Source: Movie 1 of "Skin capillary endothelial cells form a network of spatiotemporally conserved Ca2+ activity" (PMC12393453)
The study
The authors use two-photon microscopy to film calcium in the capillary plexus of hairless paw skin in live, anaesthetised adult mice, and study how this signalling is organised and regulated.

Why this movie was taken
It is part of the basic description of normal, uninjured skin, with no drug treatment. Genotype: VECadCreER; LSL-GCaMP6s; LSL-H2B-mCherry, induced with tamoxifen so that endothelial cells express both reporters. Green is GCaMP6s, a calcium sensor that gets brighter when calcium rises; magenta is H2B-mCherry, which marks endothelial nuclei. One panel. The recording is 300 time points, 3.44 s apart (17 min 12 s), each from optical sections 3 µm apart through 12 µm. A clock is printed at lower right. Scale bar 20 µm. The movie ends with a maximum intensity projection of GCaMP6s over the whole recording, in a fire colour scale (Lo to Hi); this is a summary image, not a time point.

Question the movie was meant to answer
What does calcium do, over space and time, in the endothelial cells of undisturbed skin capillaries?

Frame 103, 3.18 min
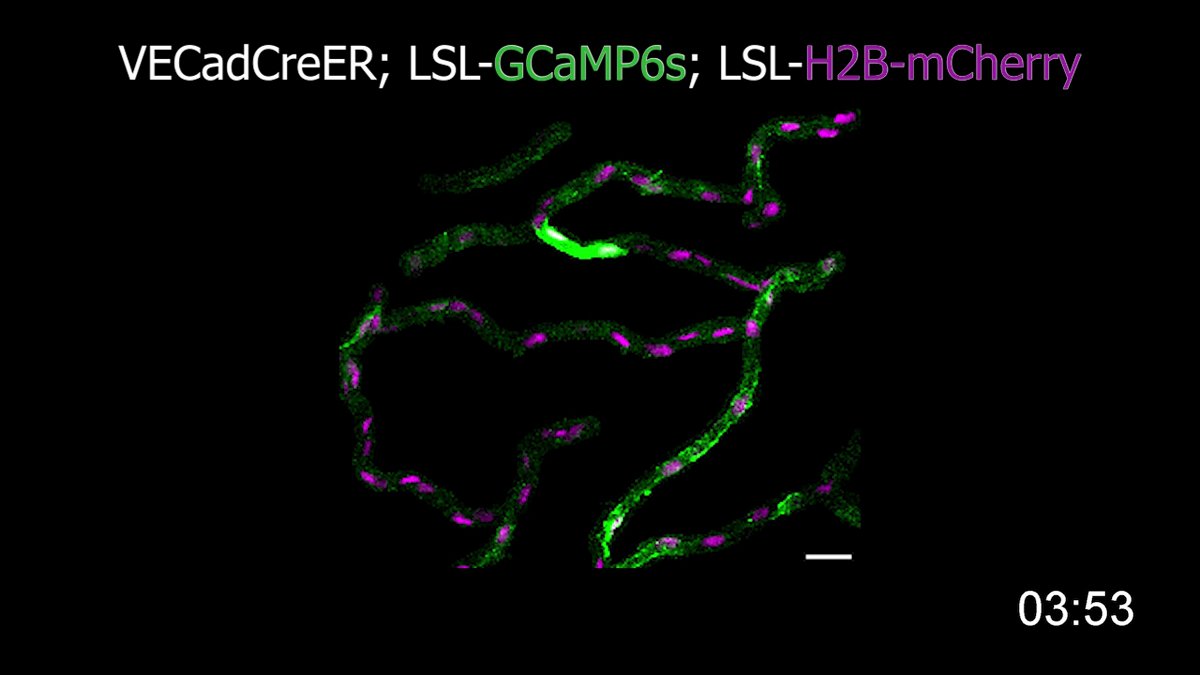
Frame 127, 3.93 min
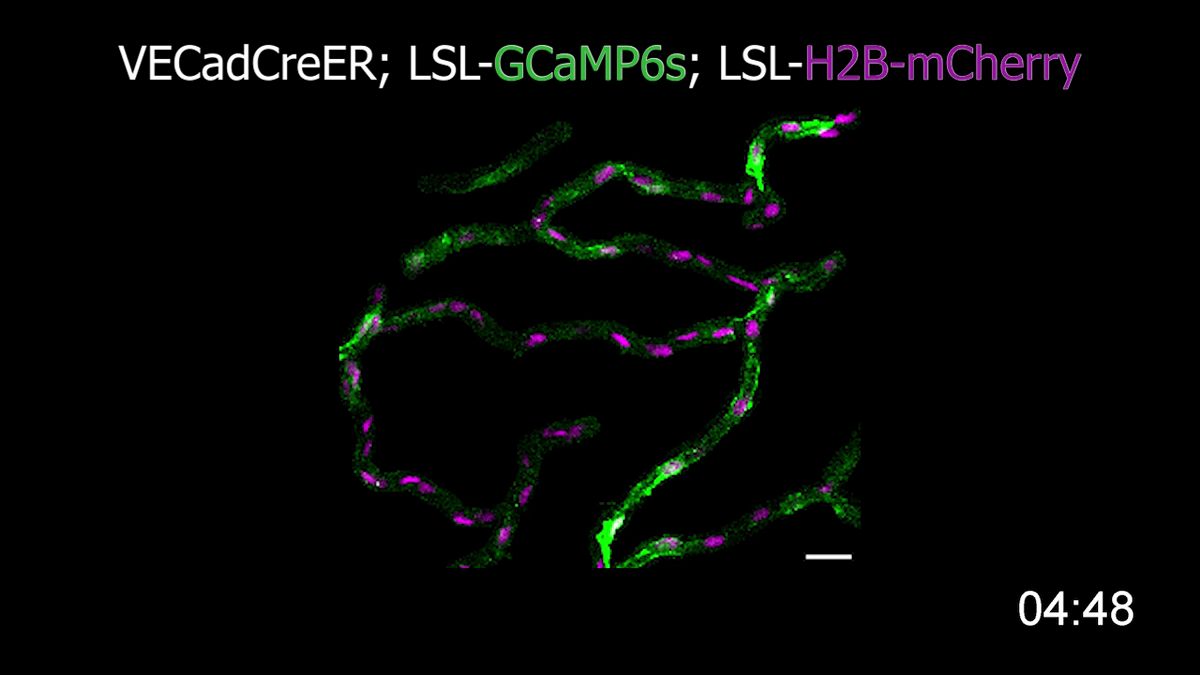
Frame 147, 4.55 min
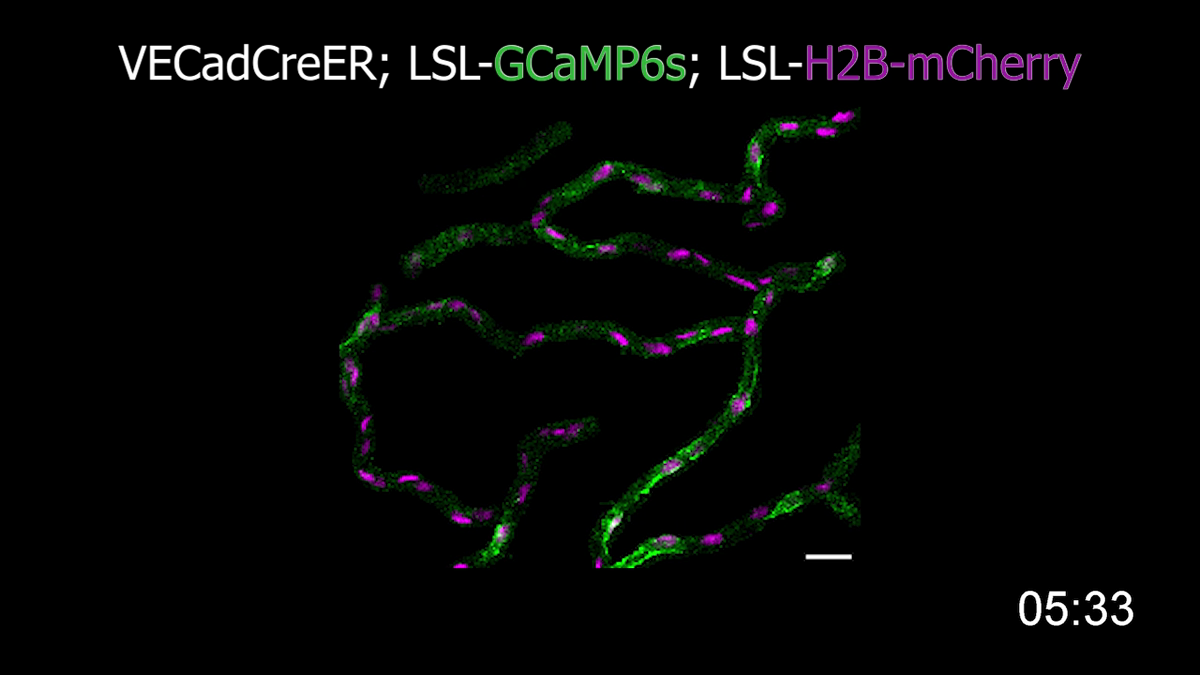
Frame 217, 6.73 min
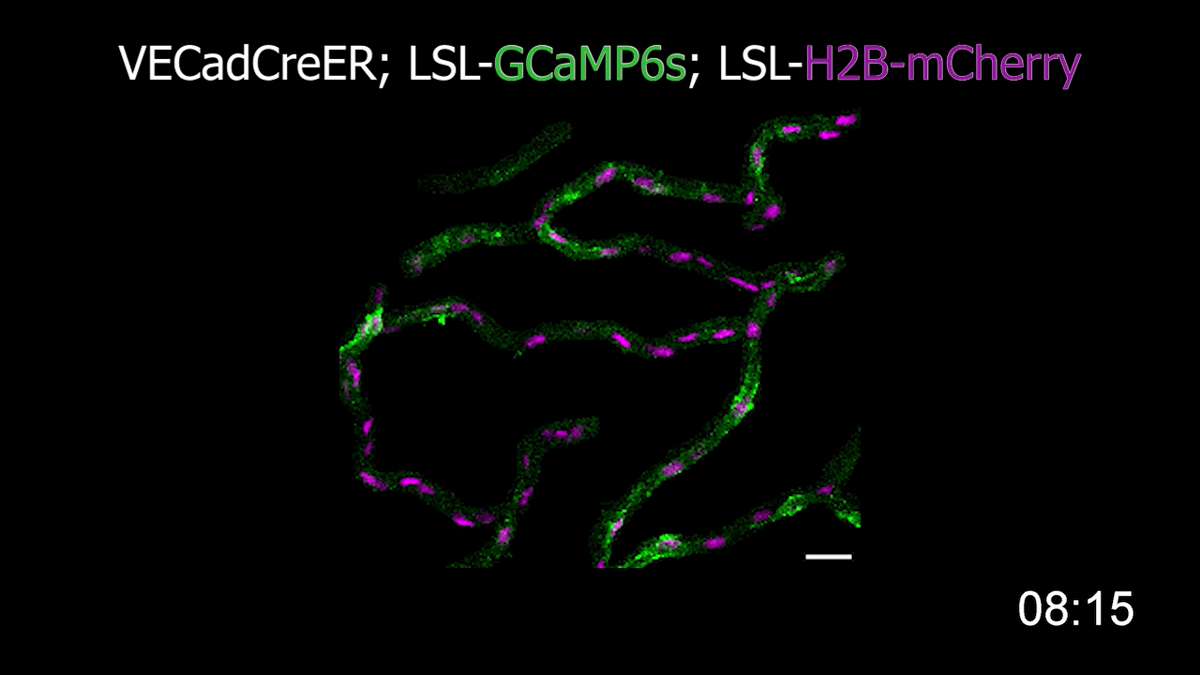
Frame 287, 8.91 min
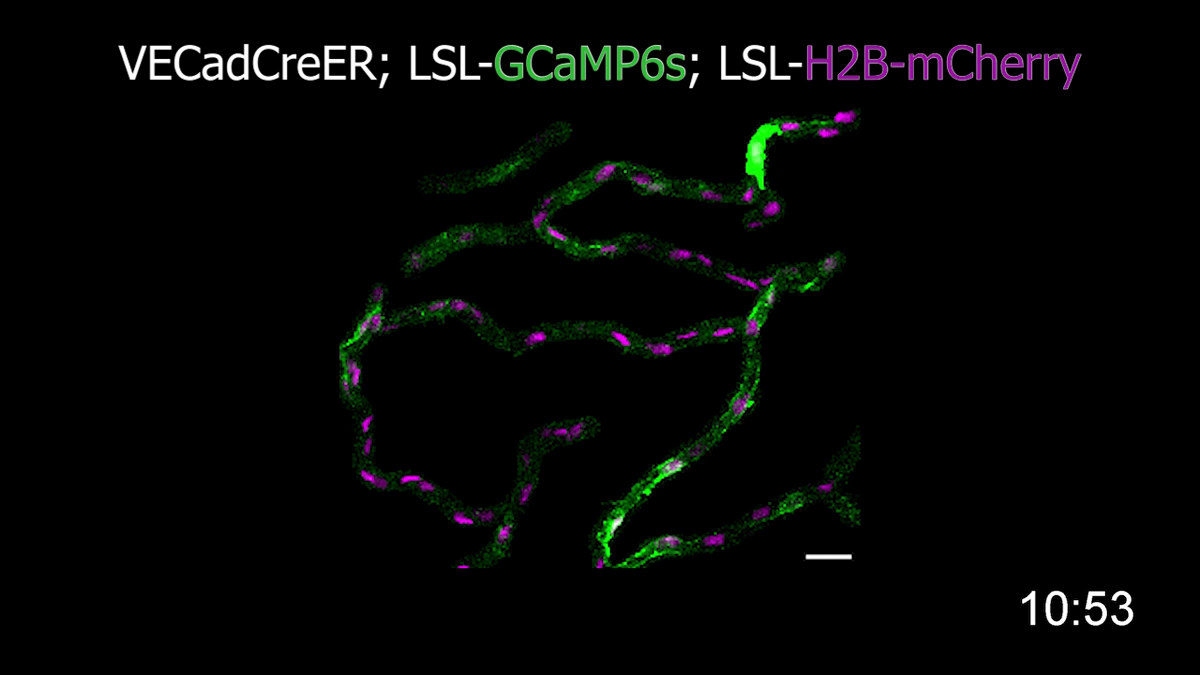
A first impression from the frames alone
A compact spur lights up about half a minute before the whole cell responds. Seen: at clock 8:15 a small, intense GCaMP6s spot or spur sits at the lower wall beside this nucleus while most of the cell is only modestly bright. It is weaker at 8:22. The cell's sustained response follows (8:42-9:10 in my notes, strong on the 9:00 sheet). A short spur is also visible near here in the final projection, and the notes did not describe it. Inference: it could be a process or thin cell edge acting as an initiation site, an endothelial contact with a mural cell, or a separate reporter-positive cell outside the tube. A single event cannot show that the spot caused the later response.

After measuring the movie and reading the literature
A vessel spur flashes; no sign it triggers
A tiny spur on a skin capillary flashed with calcium for about 20 seconds, and the vessel stretch beside it responded soon after, but that response began roughly 10 micrometres or more away from the spur, so there is no good evidence that the spur started it.

No stain, raw z section or intervention is available, so whose process this is and what it causes remain untested.

In undisturbed skin, the left end of the middle capillary carries a small spur on its lower side, close to a nucleus. The first reader saw it flash at 8:15 and asked whether it started the cell's response half a minute later.

The flash is real. It spans about seven time points, 485 to 506 s, in a fixed place 3-4 µm beyond the wall. Green rises from 34 to 205 while the cell body stays at baseline. The brightest point coincides with a shift of about two pixels, but still points on both sides show the spur bright. A faint structure is there through much of the recording, which suggests a lasting process or thin edge rather than a passing particle.

The trigger idea is not supported. Calcium first rises at 513 s roughly 10 µm or more from the spur and reaches the wall above it only at 526 s. Two of the three responses measured start at that far end; the third is unresolved. Cell borders are not visible, so this spread may cross between two cells. A clear flash precedes one of five responses, and chance alone would place a random flash that close about 15% of the time.

Some measurements point the other way. A weaker rise at 372 s, shared with the lower wall, came about 34 s before another response. Outside the flash, the spur's signal partly follows the lower wall (r about 0.6). Across seven panels, 24 of 115 compact events were followed by unusually high nearby activity, about twice the expected number. Clustering of activity could explain this, but a priming role is not excluded.

Small events are not unique to this spur: the detector finds them in all three other movies measured, and none in time-shuffled pixels, though some hits are parts of larger cells. One isolated spot in media-6 Day 1 flashes repeatedly beside an almost quiet surround.

The favoured reading is a local event in a cell process, probably endothelial. The paper shows this field in Figure 1A, spur included but unmentioned; its nucleus masks and 7.6 µm squares are too coarse to isolate it. Local calcium events are known at endothelial projections in arteries (PMC6791503) and in brain capillaries (cited in PMC10441279). What is left as new is a single example in skin.

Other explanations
1) The spur triggers or primes the response (about 12%). For: order in time; the weak 372 s rise; the pooled excess of 24/115. Against: onset first at x 388-418, roughly 10-24 µm away, with the wall above the spur 13 s later; no flash above threshold before 4 of 5 responses. Chance estimate: five responses with 30 s windows cover about 15% of the recording.
2) The spur belongs to a second endothelial cell overlapping in projection (about 20%; compatible with a local event). For: lower wall and spur can be active apart from the cell (372 s). Against: no extra nucleus in the spur. Likewise a faint nucleus near x 395-408 means the left-to-right spread may cross a cell border.
3) Mural cell, macrophage or other perivascular cell (about 10%). VECad-CreER should not label it; off-target recombination cannot be excluded.
4) Passing blood cell or debris (about 3%): fixed position and faint permanent structure argue against.
5) Motion, masking or noise (<3%): the jump affects one bright point only. The hand-drawn static mask may cut the spur short.
6) The neighbouring junction cell, peaking at 482 s, drove the spur (about 5%): it peaked again near 578 s with no spur event.
Identity rivals (2-3) and causal rivals (1, 6) overlap, so these do not sum to 100%.

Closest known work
Nearest opened: PMC6791503 (opened passages): spontaneous local IP3-mediated endothelial events, preferentially at myoendothelial projections. Same: local calcium at endothelial projections. Differs: rat mesenteric arteries, smooth muscle contacts.
PMC10441279 (opened passages): cites Longden 2021 for brain-capillary endothelial events from small brief proto-events to sustained compound events up to about a minute. Same: local, tens of seconds. Differs: brain, no lateral spur. Its reference list includes Isshiki 1998, calcium waves from caveolin-rich cell edges (title only). Longden 2021 (PMC8294755) could not be opened.
PMC12393453 (opened) and PMC13320711 (searched by term): same data, no subcellular event or spur described.
PMC6374405 (abstract only): zebrafish endothelial calcium oscillations. PMC13364158 (opened by term): skin vascular imaging method, only a reference-list match.
Left as new: a single example of such an event at an outward spur of an adult skin capillary.

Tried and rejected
First crop missed the spur. Follow-up test of compact events: main movie 5 of 22 at rank p<0.1 (about 2 expected; four of the five not the spur, clustered at one active site, x 346-381; the spur's own p = 0.08); pooled 24 of 115. An excess, but windows are not independent and activity clusters, so it is reported as evidence against independence, not proof of triggering. Automated protrusion search did not isolate the spur, so it fails its positive control and is not used. The compact-event detector also returns parts of larger bright cells and image borders, so counts are upper limits. A possible second spur at (424,325) brightens at 960-1005 s with its wall, so it is not an independent case. Not run: onset order for the 196 and 313 s responses, and a systematic test of sub-threshold spur rises.

